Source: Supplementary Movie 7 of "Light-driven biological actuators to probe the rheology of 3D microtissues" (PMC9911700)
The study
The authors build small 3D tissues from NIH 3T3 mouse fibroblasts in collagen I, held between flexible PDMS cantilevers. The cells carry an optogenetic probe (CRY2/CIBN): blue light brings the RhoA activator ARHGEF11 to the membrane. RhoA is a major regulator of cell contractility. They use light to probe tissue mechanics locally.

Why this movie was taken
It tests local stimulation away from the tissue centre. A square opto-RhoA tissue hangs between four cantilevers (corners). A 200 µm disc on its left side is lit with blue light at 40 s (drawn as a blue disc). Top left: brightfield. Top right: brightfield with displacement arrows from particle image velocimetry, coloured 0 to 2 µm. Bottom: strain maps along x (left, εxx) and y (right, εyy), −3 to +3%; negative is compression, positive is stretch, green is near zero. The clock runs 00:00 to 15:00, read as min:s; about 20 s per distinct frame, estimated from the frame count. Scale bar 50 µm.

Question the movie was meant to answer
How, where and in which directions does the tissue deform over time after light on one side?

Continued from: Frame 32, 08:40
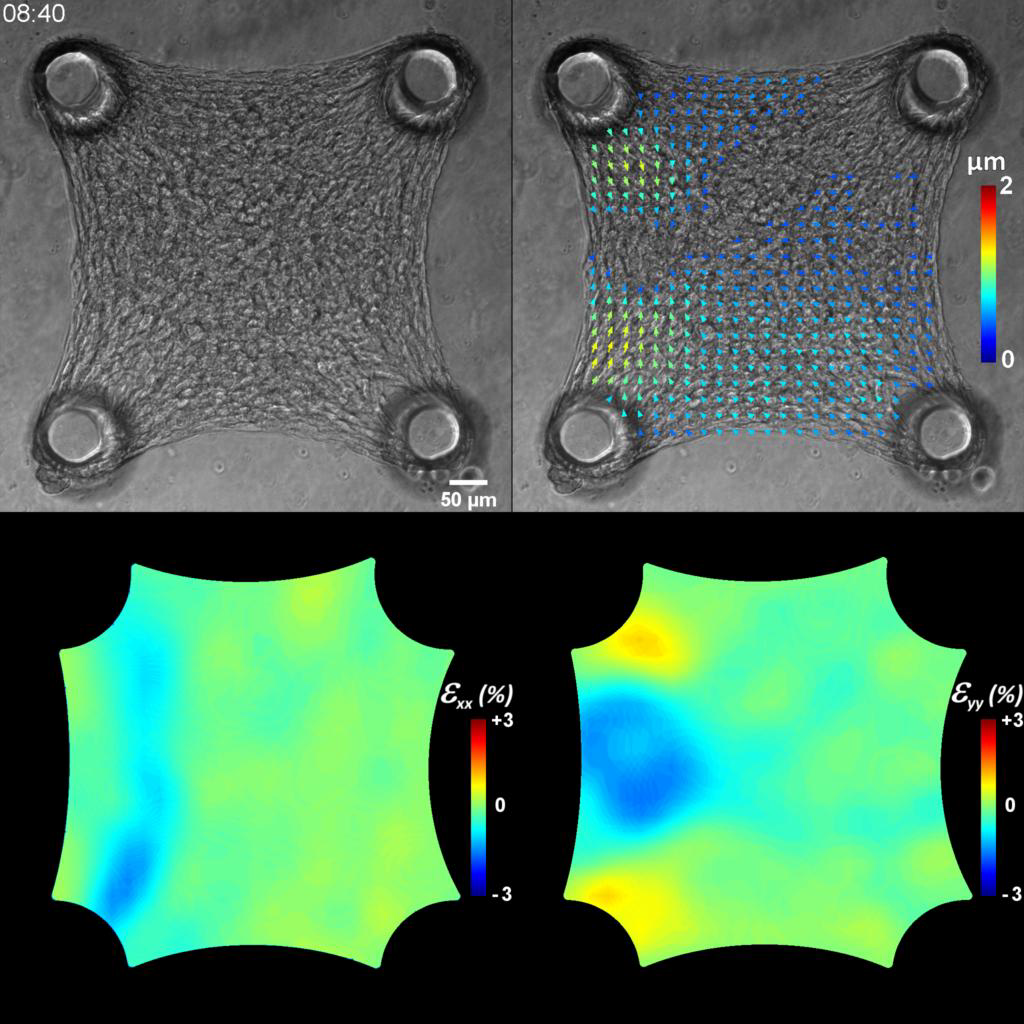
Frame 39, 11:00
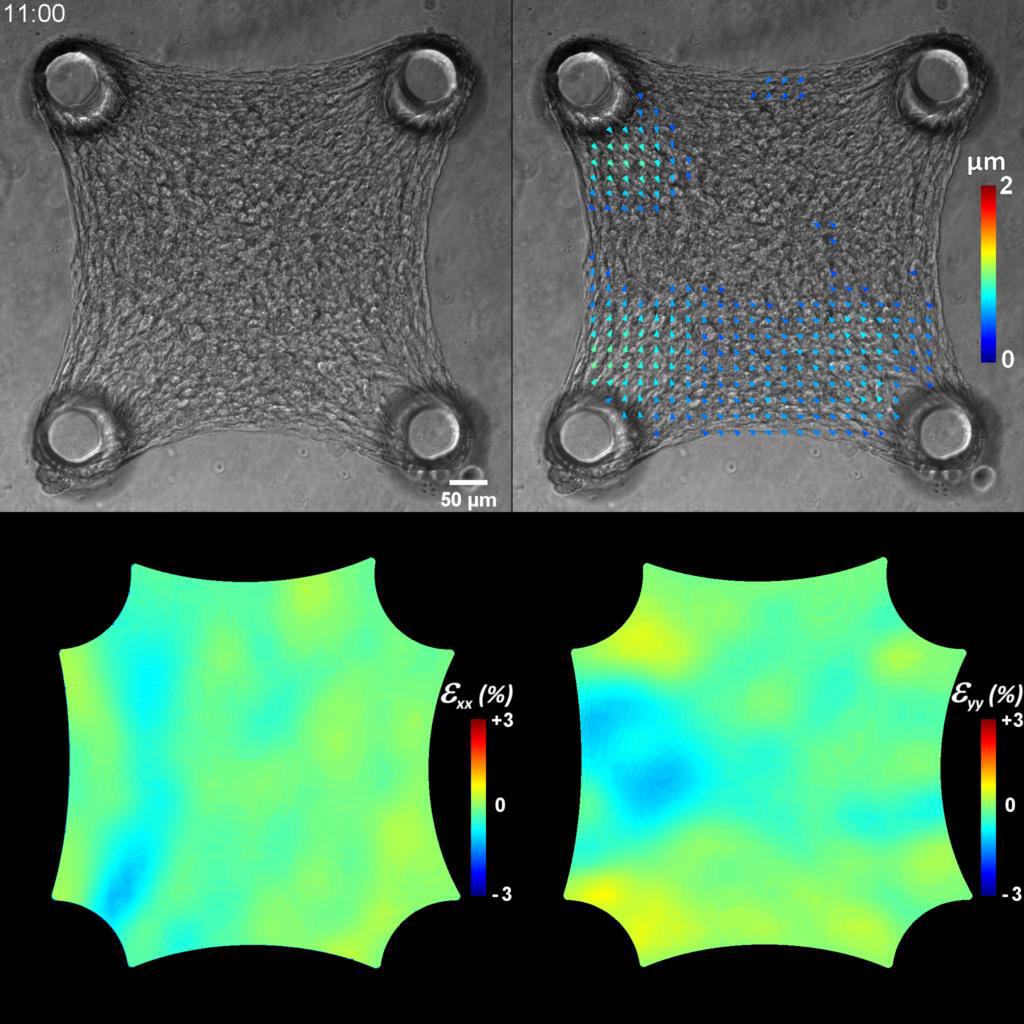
The lit fibroblasts have lost more than half of their extra contraction, and the tissue keeps recoiling without any sudden release. Peak εyy compression falls from about 1.55% to 1.15%, stretch in the post-side flanks to about 0.6–0.8%, and the left posts keep only about a quarter of their inward approach. The lit zone retains some 40% of its peak y compression but little more than a quarter along x. This fits RhoA–myosin activity decaying gradually as the remaining CRY2–CIBN pairs separate. The εyy zone now breaks into a patch at the free edge and another further inside, so neighbouring cell groups may be relaxing at different rates, though noise weighs more at this strain.

Motion above the disc shrinks to about 0.9 µm and turns oblique: the part directed toward the disc recoils, but the margin stays drawn inward. The lower right tissue also stays displaced, by about 0.6–0.8 µm toward the interior, nearly matching the lower left, and weak εyy compression near the right edge has grown slowly. Towing by the disc should fade with its pull, and debris in the surrounding medium stays almost still, so this is not drift of the whole view. Local spontaneous contraction or incompletely reversed deformation is more likely.

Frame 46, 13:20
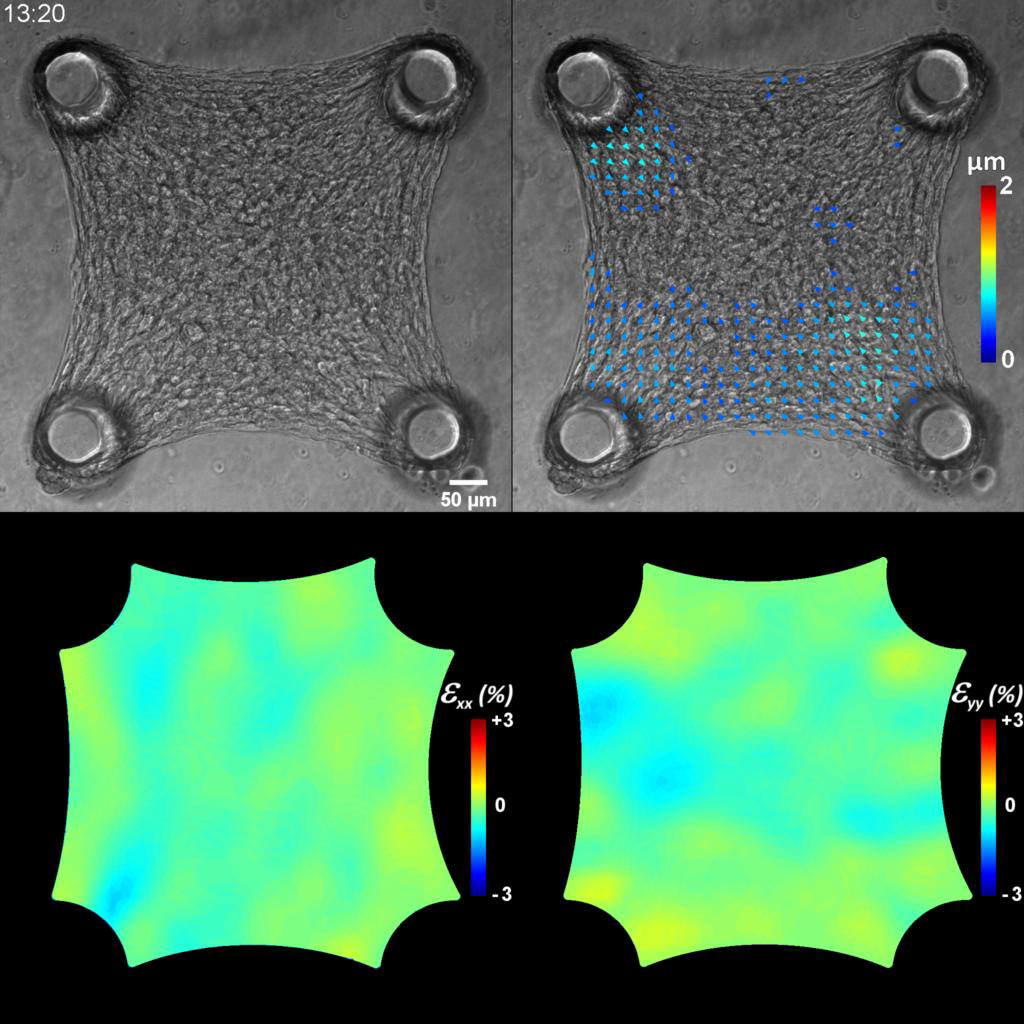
The lit fibroblasts have lost most of their extra contraction, and the left side keeps recoiling along y. Average y compression in the lit zone eases from about 0.8% to 0.5%, its free-edge patch from 1.1% to 1.0% and its inner patch a little more, to about 0.85%. Flank stretch drops to 0.3–0.55%, and the left posts give back a little more of their inward bend. This fits RhoA–myosin activity nearing its resting level while stretched matrix and posts return stored energy. The two εyy patches fade in place, so they are probably real local differences rather than tracking noise. The εxx focus near the lower left post also weakens slightly, to about 1%.

The margins do not follow. Tissue above the disc is still displaced by about 0.7–0.8 µm, but half of that now points into the tissue rather than toward the disc. The lower right stays displaced by 0.7–0.8 µm toward the interior, now more than the lower left, and εyy compression near the right edge persists. A fading pull from the left cannot easily explain this, so local spontaneous contraction or a lasting rearrangement of cells and matrix, superimposed on the light response, is more likely. Full elastic recovery is therefore hard to judge from displacement alone.

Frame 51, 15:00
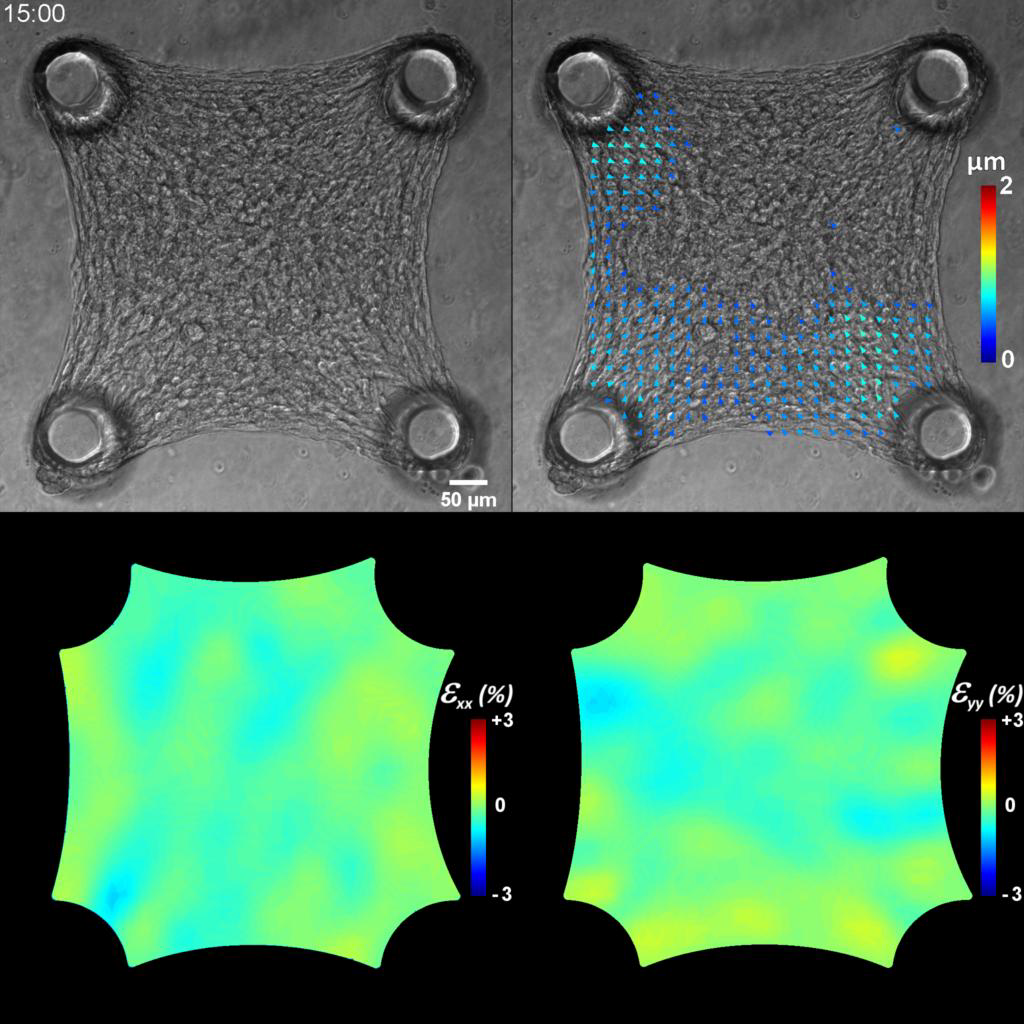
The light-driven contraction has nearly run out, and the tissue is close to its resting force balance with a small residual deformation. The cantilevers report this most directly: post spacing is back to within about 0.15 µm of the start, against about 1 µm at peak load on the left. Average compression in the lit zone is down to about 0.4% along y and 0.1% along x. The interior εyy patch eases to about 0.7%, and the stretched flank near the upper left post returns almost to baseline. The free-edge patch and the εxx focus near the lower left post stay close to 1%, so recovery there has nearly stalled. This fits RhoA–myosin activity approaching its resting level, with some viscous lag or rearrangement in the matrix or cytoskeleton.

Displacement no longer reports the pull of the disc. Tissue above it is still moved by about 0.7 µm, but almost entirely inward from the free edge; the lower right remains 0.7–0.8 µm inward with its own εyy compression. Left and right margins are thus drawn toward each other, a pattern that drift of the view cannot produce, so slow local contraction or incompletely reversed shape change probably sets what remains. The same tissue also kept patchy residual strain 14 min after central light (Supplementary Movie 6).

Overall, local RhoA activation produced a fast, two-axis contraction that bent the posts, towed unlit tissue, stretched the anchored flanks along y and then largely reversed over minutes. The movie ends before complete recovery can be tested.

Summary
3T3 fibroblasts hold this collagen microtissue under actomyosin tension against four cantilevers. Blue light recruits ARHGEF11 to the membrane, where it activates RhoA, which probably drives myosin through ROCK. Before the light (00:00–00:40) the tissue shows only strain noise. By 01:00, about 20 s after illumination, the left side is compressed by up to about 1% along both axes, all posts bend inward, and smaller displacements reach the unlit right side. Post load levels off by about 02:00, but the lit zone keeps shortening: at 03:00 it averages 1.7% along y (peak about 2.4%), stretching the anchored flanks between it and the left posts. At 05:20 peak y compression is still near 2.5% and flank stretch reaches about 1.6%, while x compression and post load are already easing. The tissue then recoils on both axes. Peak εyy falls to about 1.15% by 11:00, and by 15:00 the posts are nearly back and only local strains of up to about 1% remain. The gradual decline fits CRY2–CIBN dissociation and loss of RhoA–myosin activity, with stretched matrix, cells and posts pulling back, but the movie measures none of these molecules.

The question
The movie answers this clearly for place and direction, and partly for recovery. The tissue contracts on the lit side within 20 s (01:00), peaks at about 03:20 along x and 04:20 along y, and mostly relaxes by 15:00. Along y, the lit zone compresses from the free edge inward and both post-side flanks stretch (05:20). Along x, compression forms a narrower band just inside the edge and continues beyond the light toward both left posts. Averaged over the lit tissue, compression is about 1.7 times larger along y at 04:20 and lasts longer there. The same tissue lit at its centre (Supplementary Movie 6) contracts almost equally on both axes, so the anisotropy belongs to the side and comes from a weaker x response rather than a stronger y response. Unlit tissue is mostly towed with little strain. Late inward displacement of the margins (11:00, 15:00) obscures full recovery, and a single tissue cannot separate fibre alignment from anchoring geometry and the free boundary.

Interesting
First, the outermost lit edge shortens by about 1.5% along y but only 0.4% along x, whereas tissue just inside shortens on both axes (05:20). Actin and collagen are aligned along the sides of a similar tissue (Supplementary Movie 8), so edge cells may contract along their length only. I am moderately confident, since strain estimates are weaker at a boundary. Imaging actin and phosphorylated myosin, and repeating the test with the alignment altered, would check this.

Second, x compression appears in the unlit flanks at 01:00, before they stretch along y, and lingers near the lower left post. A tightened free edge squeezing the flank against the towed interior, scattered light or locally slower recoil could explain it; I am unsure which. A membrane-recruitment reporter would show whether those cells were activated, and a mechanical model with measured stiffness could test passive coupling.

Third, post spacing recovers by about 85% on the left, yet the left and right margins stay 0.3–0.9 µm inward and weak y compression grows near the right edge (11:00, 15:00). Whole-view drift cannot draw opposite margins together. Spontaneous contraction, a delayed response to stretch, or incompletely reversed rearrangement remain possible, and earlier central stimulation of this tissue may matter. My confidence in the cause is low. Unlit controls, repeated pulses and local myosin inhibition would distinguish these.

